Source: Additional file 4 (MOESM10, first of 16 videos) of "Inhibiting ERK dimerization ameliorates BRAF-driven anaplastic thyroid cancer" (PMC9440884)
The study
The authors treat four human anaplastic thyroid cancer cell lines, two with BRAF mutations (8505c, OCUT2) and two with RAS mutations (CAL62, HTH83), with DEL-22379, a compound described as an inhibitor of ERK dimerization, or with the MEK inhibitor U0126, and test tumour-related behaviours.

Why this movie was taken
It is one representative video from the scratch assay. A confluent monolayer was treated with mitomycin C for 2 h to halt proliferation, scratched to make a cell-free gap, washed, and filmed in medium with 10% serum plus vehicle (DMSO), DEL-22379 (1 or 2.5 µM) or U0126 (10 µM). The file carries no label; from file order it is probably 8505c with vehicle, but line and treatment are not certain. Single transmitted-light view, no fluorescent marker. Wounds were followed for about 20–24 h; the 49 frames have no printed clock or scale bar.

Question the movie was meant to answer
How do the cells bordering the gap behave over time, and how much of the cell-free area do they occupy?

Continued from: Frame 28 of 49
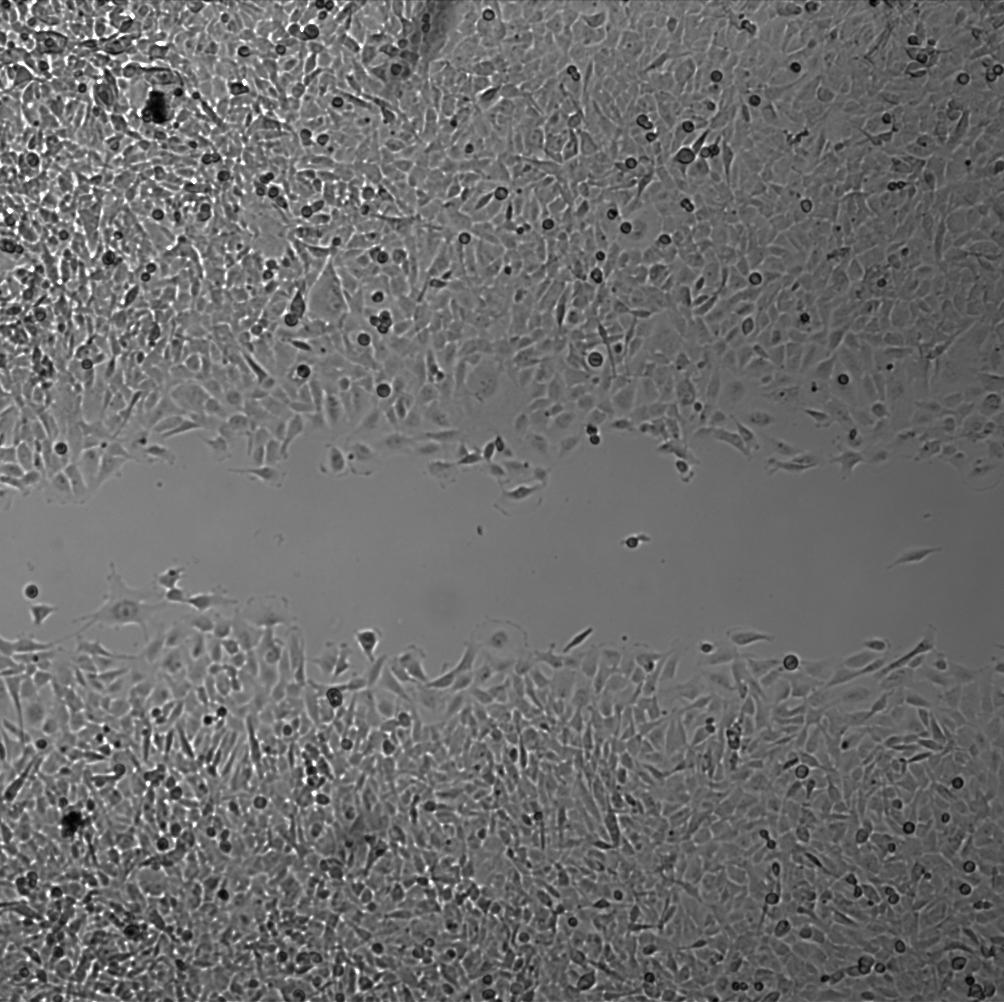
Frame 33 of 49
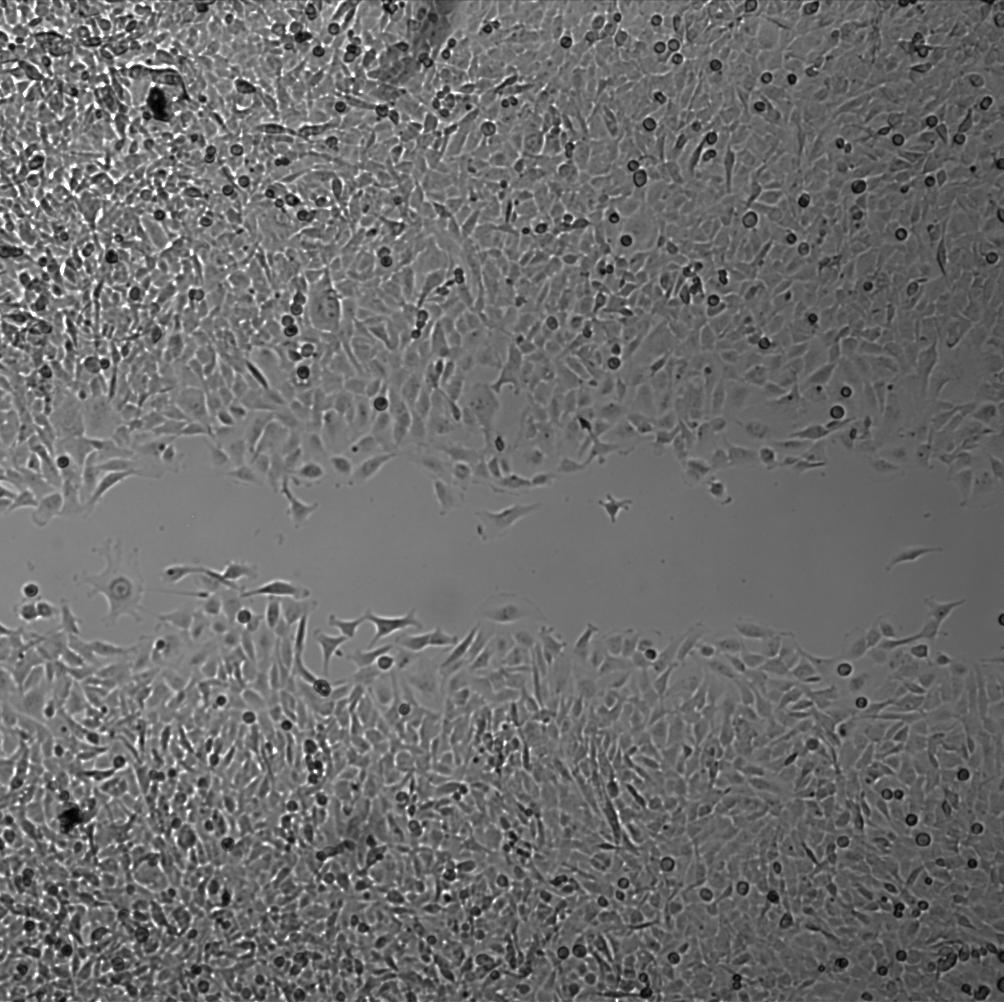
The sheets keep closing collectively, gaining a little under a tenth of the original gap, while more single cells pull ahead. On the upper margin, a cell lying along the edge turns to face the gap, then crawls out with a spread front and a thin tail to the sheet, so contact neither fixes its axis nor holds it back. Another, probably the rounding cell I described as taken up, stands clear again, so that contact was temporary.

On the lower border, the half-disc cell carries its lamella and nucleus steadily forward. The border cell that had rounded splits into two bodies, and these spread back into flat border cells within about three frames. Death would not give this sequence, so at least one cell has divided despite mitomycin C and adds a cell to the front. The star-shaped giant advances but then extends spiky processes almost all round, suggesting weaker front–rear polarity.

The compact cell in mid-gap spreads into a long spindle, then contracts toward its upper end: a cycle of extension, adhesion and probably myosin-driven rear retraction that yields real displacement. A nearby spindle stays put, so elongation alone is not migration. The oval follower behind the upper edge loses its wedge shape, so its polarity was transient.

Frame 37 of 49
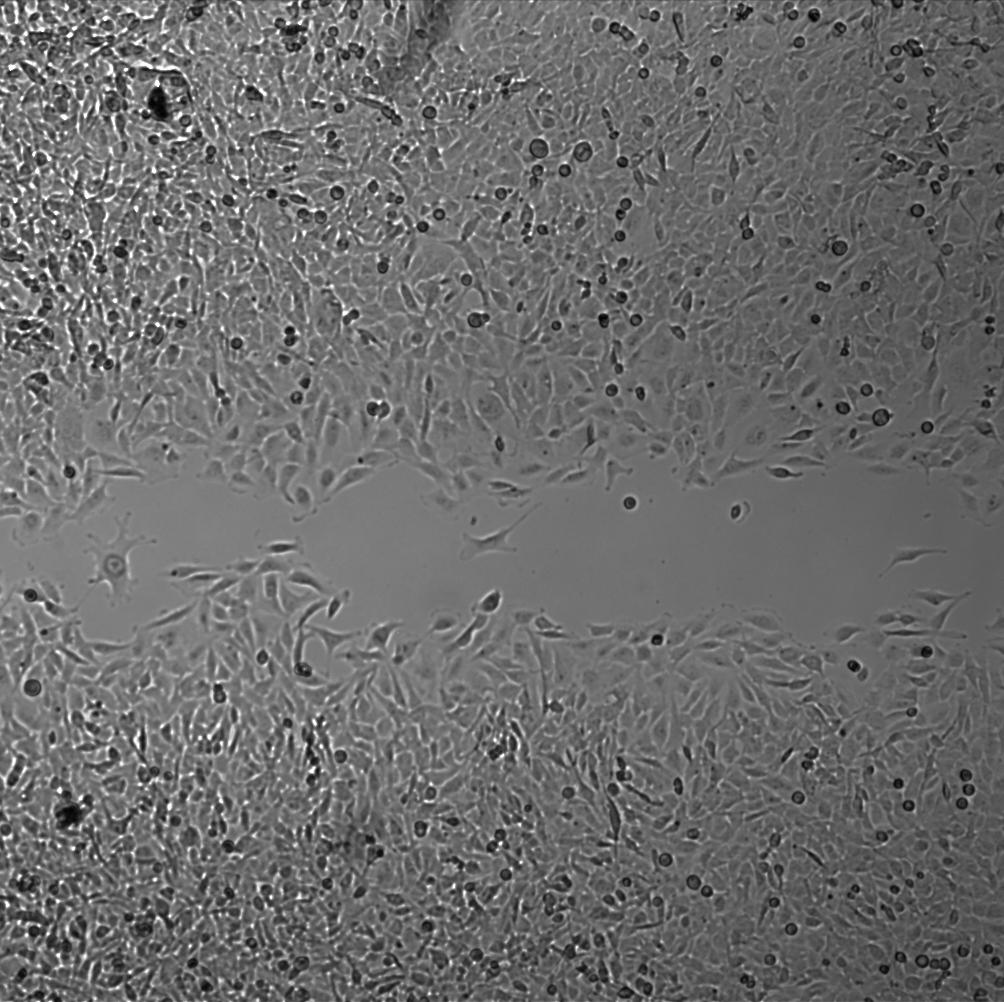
The wound is entering bridging: the lower sheet pushes out a multicellular tongue, and single cells now cross the remaining gap. The cell that left the upper margin pulls its front forward, trails and then releases a thin tail, becomes compact, and reaches the tongue's tip, where it lies as a spindle alongside the opposite leaders. This is the first cell to join the two sides, and its turn on arrival may reflect contact with them. Elsewhere the fronts gain less than before, so closure is becoming uneven.

Inside the tongue, a rounded cell splits into a pair that then flattens among its neighbours, probably another division, so the tongue may grow by cell number as well as by migration.

Protrusion does not last in every leader. The half-disc cell keeps its lamella at first, but then it appears to narrow and contract into a compact oval, probably as adhesions weaken under myosin tension. The star-shaped giant still advances toward the upper sheet despite its spikes all round, weakening my suggestion that these signal poor polarity.

In mid-gap, the cell that had come from the lower border alternates between spindle and compact forms, then rounds into a smooth sphere. Its neighbour off the upper edge stays compact and detached.

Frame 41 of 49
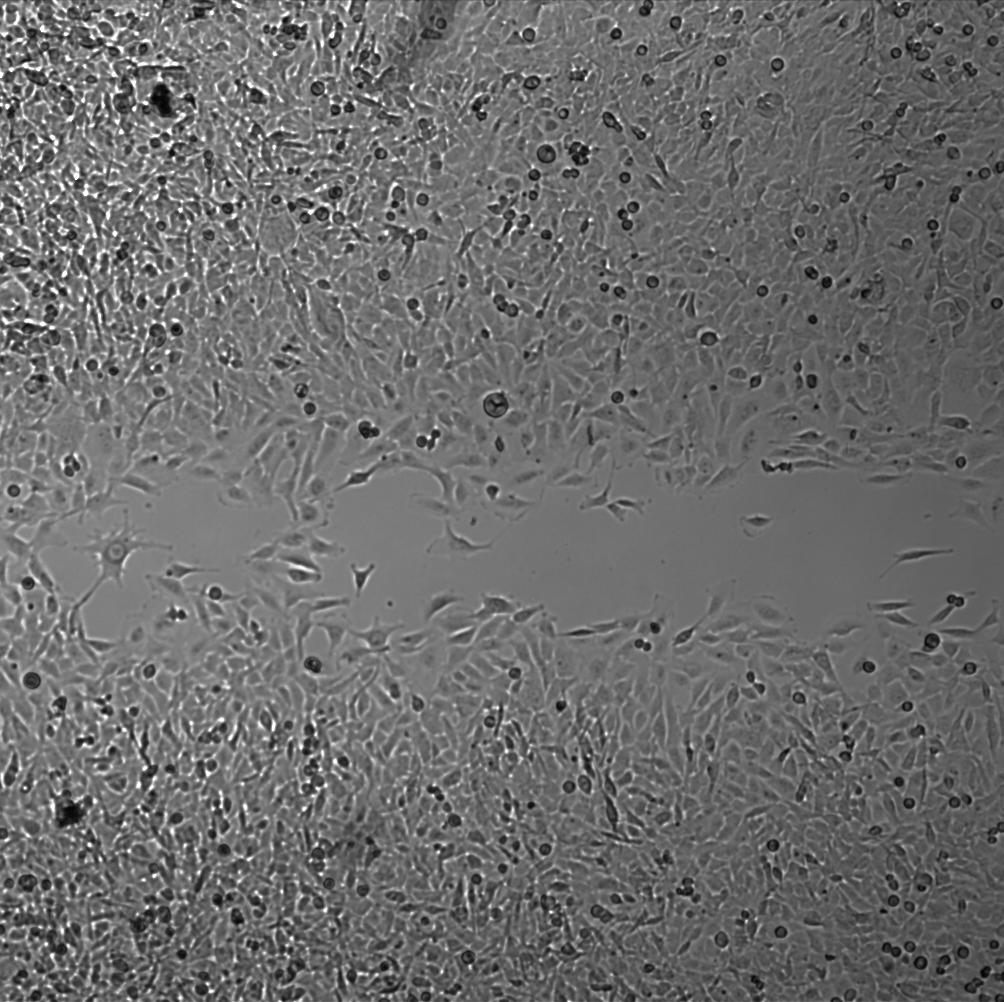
The wound is being bridged locally rather than closing evenly. The lower tongue and an upper leader with long processes now almost touch, and the sheets meet at one end of the gap. The star-shaped giant spans the space nearby on long arms, one reaching back to the lower sheet. Elsewhere the fronts barely advance, so occupied area now grows mainly at these meeting points.

In mid-gap, the cell that had rounded into a sphere divides. It stays round for about three frames, then becomes two bodies, which spread into a pair of spindle cells beside a leader reaching out from the upper edge. With no neighbours to hide it, this is clear bipolar division after mitomycin C. The drug is known to slow replication through DNA crosslinks (PMC4278321), so a cell already past S phase could have escaped.

A cell that had peeled off the tongue's flank stands alone with three points. The half-disc cell rounds fully, then a spread cell occupies its place, so its contraction was probably reversible.

Behind the upper front, a giant flat cell, probably the follower seen earlier, rounds into a large sphere with dark lines meeting in a Y. This could be a multipolar metaphase, plausible in a polyploid cancer cell, but dying cells also round up, and it has not divided yet.

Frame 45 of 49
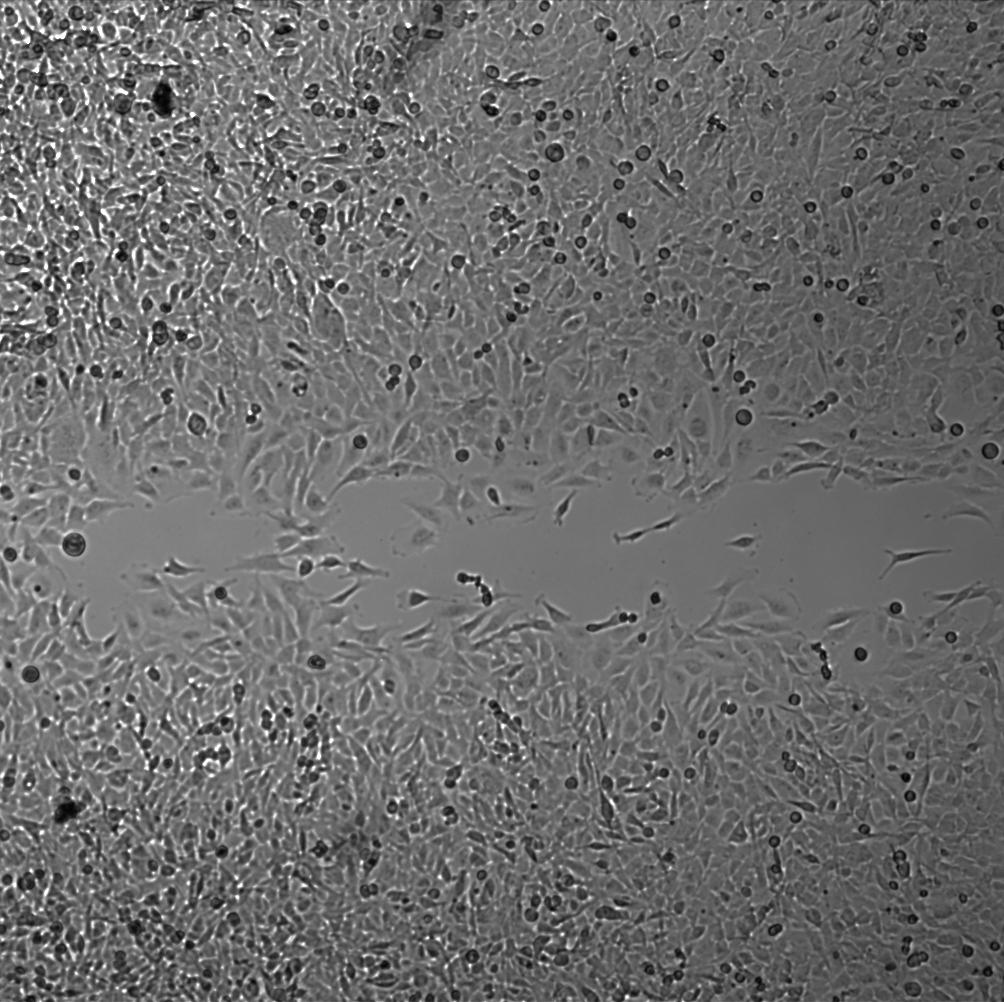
The sheets now touch: the upper leader meets the lower tongue as a continuous cell bridge, and the three-pointed cell joins its side. Elsewhere the fronts gain little. In mid-gap, the two daughters of the divided cell lie side by side, then swing apart and stretch end to end as motile spindles, so sister cells born in the gap now occupy substrate there. The star-shaped giant drops its long arms and rounds into a sphere, so its patch of substrate reopens. It may be entering mitosis, or dying.

The giant sphere behind the upper front breaks into a cluster of several bodies, which shrinks over the next frame and is replaced by small flat cells. After the Y-shaped figure, this best fits multipolar division with respreading, though some fragments may have died. Cancer cells elsewhere do divide in three or more directions (PMC2289843). A smaller rounded cell inside the lower sheet also breaks into several bodies, and small flat cells take its place.

Near the lower border, two more rounded cells become short chains of bodies between consecutive frames; one is the former half-disc cell, which had rounded again. Whether these chains are dividing or dying cells would be settled by respreading. Closure does not report migration alone.

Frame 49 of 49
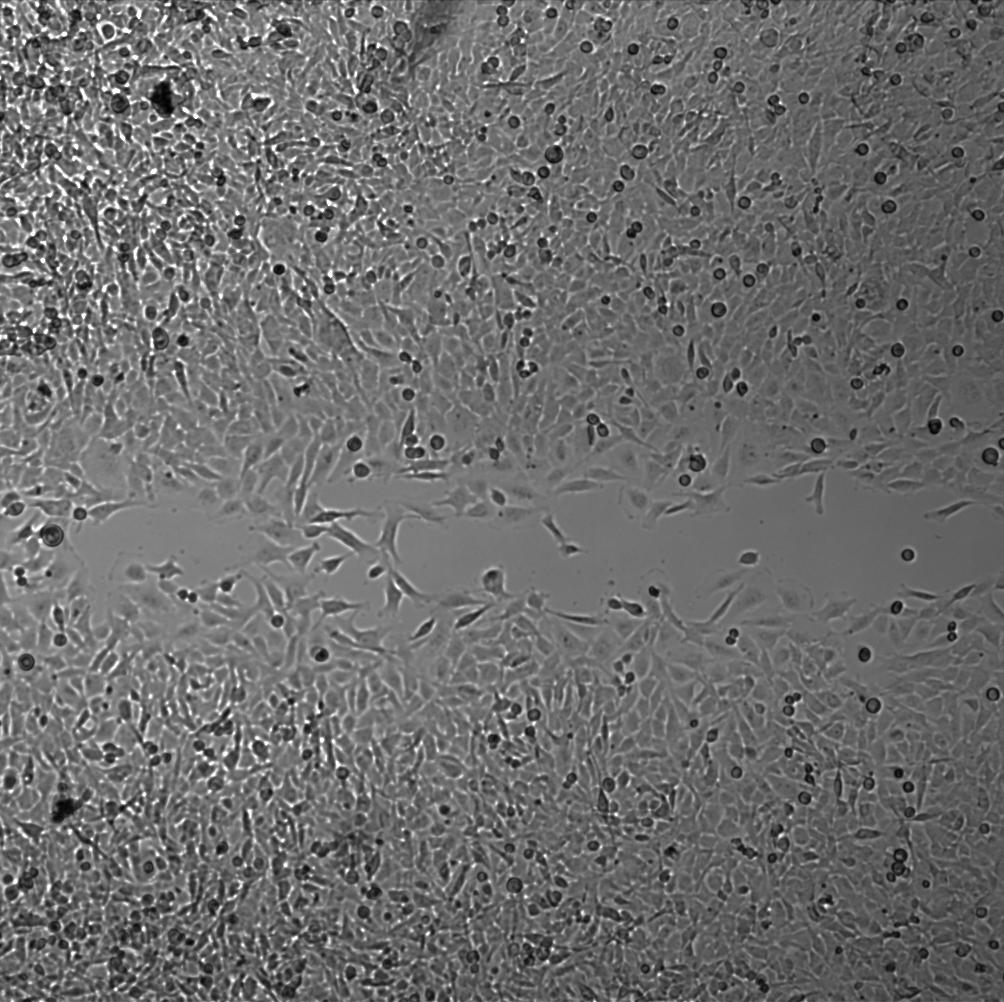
The two sheets end the recording joined by a wider bridge, but with the wound unclosed. Several cells now connect upper margin to tongue, one branched cell spanning the space beside them, so contact splits the gap in two. Roughly a sixth of the original area remains open, mostly where the fronts have nearly stalled.

Single cells add little. The sister spindles part: one rejoins the upper edge, while the other contracts in mid-gap, crawls on and ends touching a cell that reaches out from that edge. Two other lone cells contract in place, one into a sphere. Protrusion and adhesion in these cells remain reversible.

The two lower-border chains have different fates. One resolves into rounded bodies that flatten into several small cells, as expected of a division with more than two products. In the other, the former half-disc cell, the bodies draw back together while one piece spreads beside a sphere that begins to flatten, perhaps after incomplete cytokinesis. Behind the upper front, another large sphere becomes a cluster of bodies, but compact round bodies still lie there at the end, so its outcome is open. The rounded star-shaped giant neither divides nor respreads, perhaps arrested in mitosis or dying. Migration probably dominated closure, with a visible contribution from division.

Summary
The two cancer cell sheets closed most of the scratch by loosely collective migration, and some cells divided while they did so. If the 49 frames span the stated 20–24 h, each interval is roughly 25–30 min. By frame 4 (about 1.5 h), border cells had re-gripped the substrate and spread lamellae. By frame 7 they were moving their bodies forward, with followers close behind. In other cells, Rac–Arp2/3 protrusion, integrin adhesion, myosin traction and ERK-supported protrusion drive this cycle; none is labelled here. Both fronts advanced about equally and steadily to frame 23 (about 10 h), when half the gap remained, while leadership passed among border cells. Advance then slowed gradually to about half that pace or less. Single cells left and rejoined the margins, with slow rear release visible in some. A lower tongue grew by frame 37 (about 16 h) and joined the upper sheet by frame 45 (about 20 h). A lone cell in the gap rounded, divided and gave two motile daughters (frames 37–46). At the end, about a sixth of the gap was open.

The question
The border cells spread, migrated as largely continuous sheets with exchangeable leaders, and occupied a little over four-fifths of the original cell-free area. The open gap fell to about three-quarters of its starting size at frame 11, half at frame 23, a third at frame 33, a quarter at frame 37 and a sixth at frame 49. Closure ran at about 2.4% of the original area per frame to frame 23 and about 1% per frame after frame 33, when bridging was local. The movie answers the descriptive question clearly. It answers only partly how much is migration: division did escape mitomycin C, though the early, steady advance of both fronts suggests migration and spreading dominated. It cannot show ERK dependence: line and treatment are uncertain, and there is no labelled comparison here.

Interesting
1. Border cells advanced steadily, whereas most cells isolated in the gap from the start repeatedly rounded and re-extended with little net travel. One cell that left the lower border was an exception and kept pace with the fronts before it divided. Contact with the sheet may stabilise polarity, although scratch damage could also impair loose cells. Confidence: moderate. Test: track undamaged, sparsely seeded cells beside a front, with Rac and myosin reporters, with and without cadherin blockade.

2. The fronts slowed after about frame 23 while bare substrate remained, and some edge cells lay parallel to the margin. Edge tension, late mitomycin toxicity or depleted serum factors could explain this. Confidence: high for the slowing, low for its cause. Test: refresh medium, omit mitomycin, or laser-cut the edge.

3. Cells divided despite mitomycin C. Bipolar divisions with respreading daughters were seen on the lower border (frames 28–32) and in mid-gap (frames 37–46), and several large spheres, from frame 21 onward, split into many bodies, some replaced by small flat cells. Some cells may have been past S phase when treated; polyploid cells entering multipolar mitosis would fit the large ones. Other rounded cells stayed round or clumped, so arrest and death also occur. Confidence: high that some cells divided, moderate that the large splits are multipolar mitoses, low for how much division added to closure. Test: film H2B-labelled chromatin with a caspase reporter, measure EdU incorporation, and compare with untreated cells.

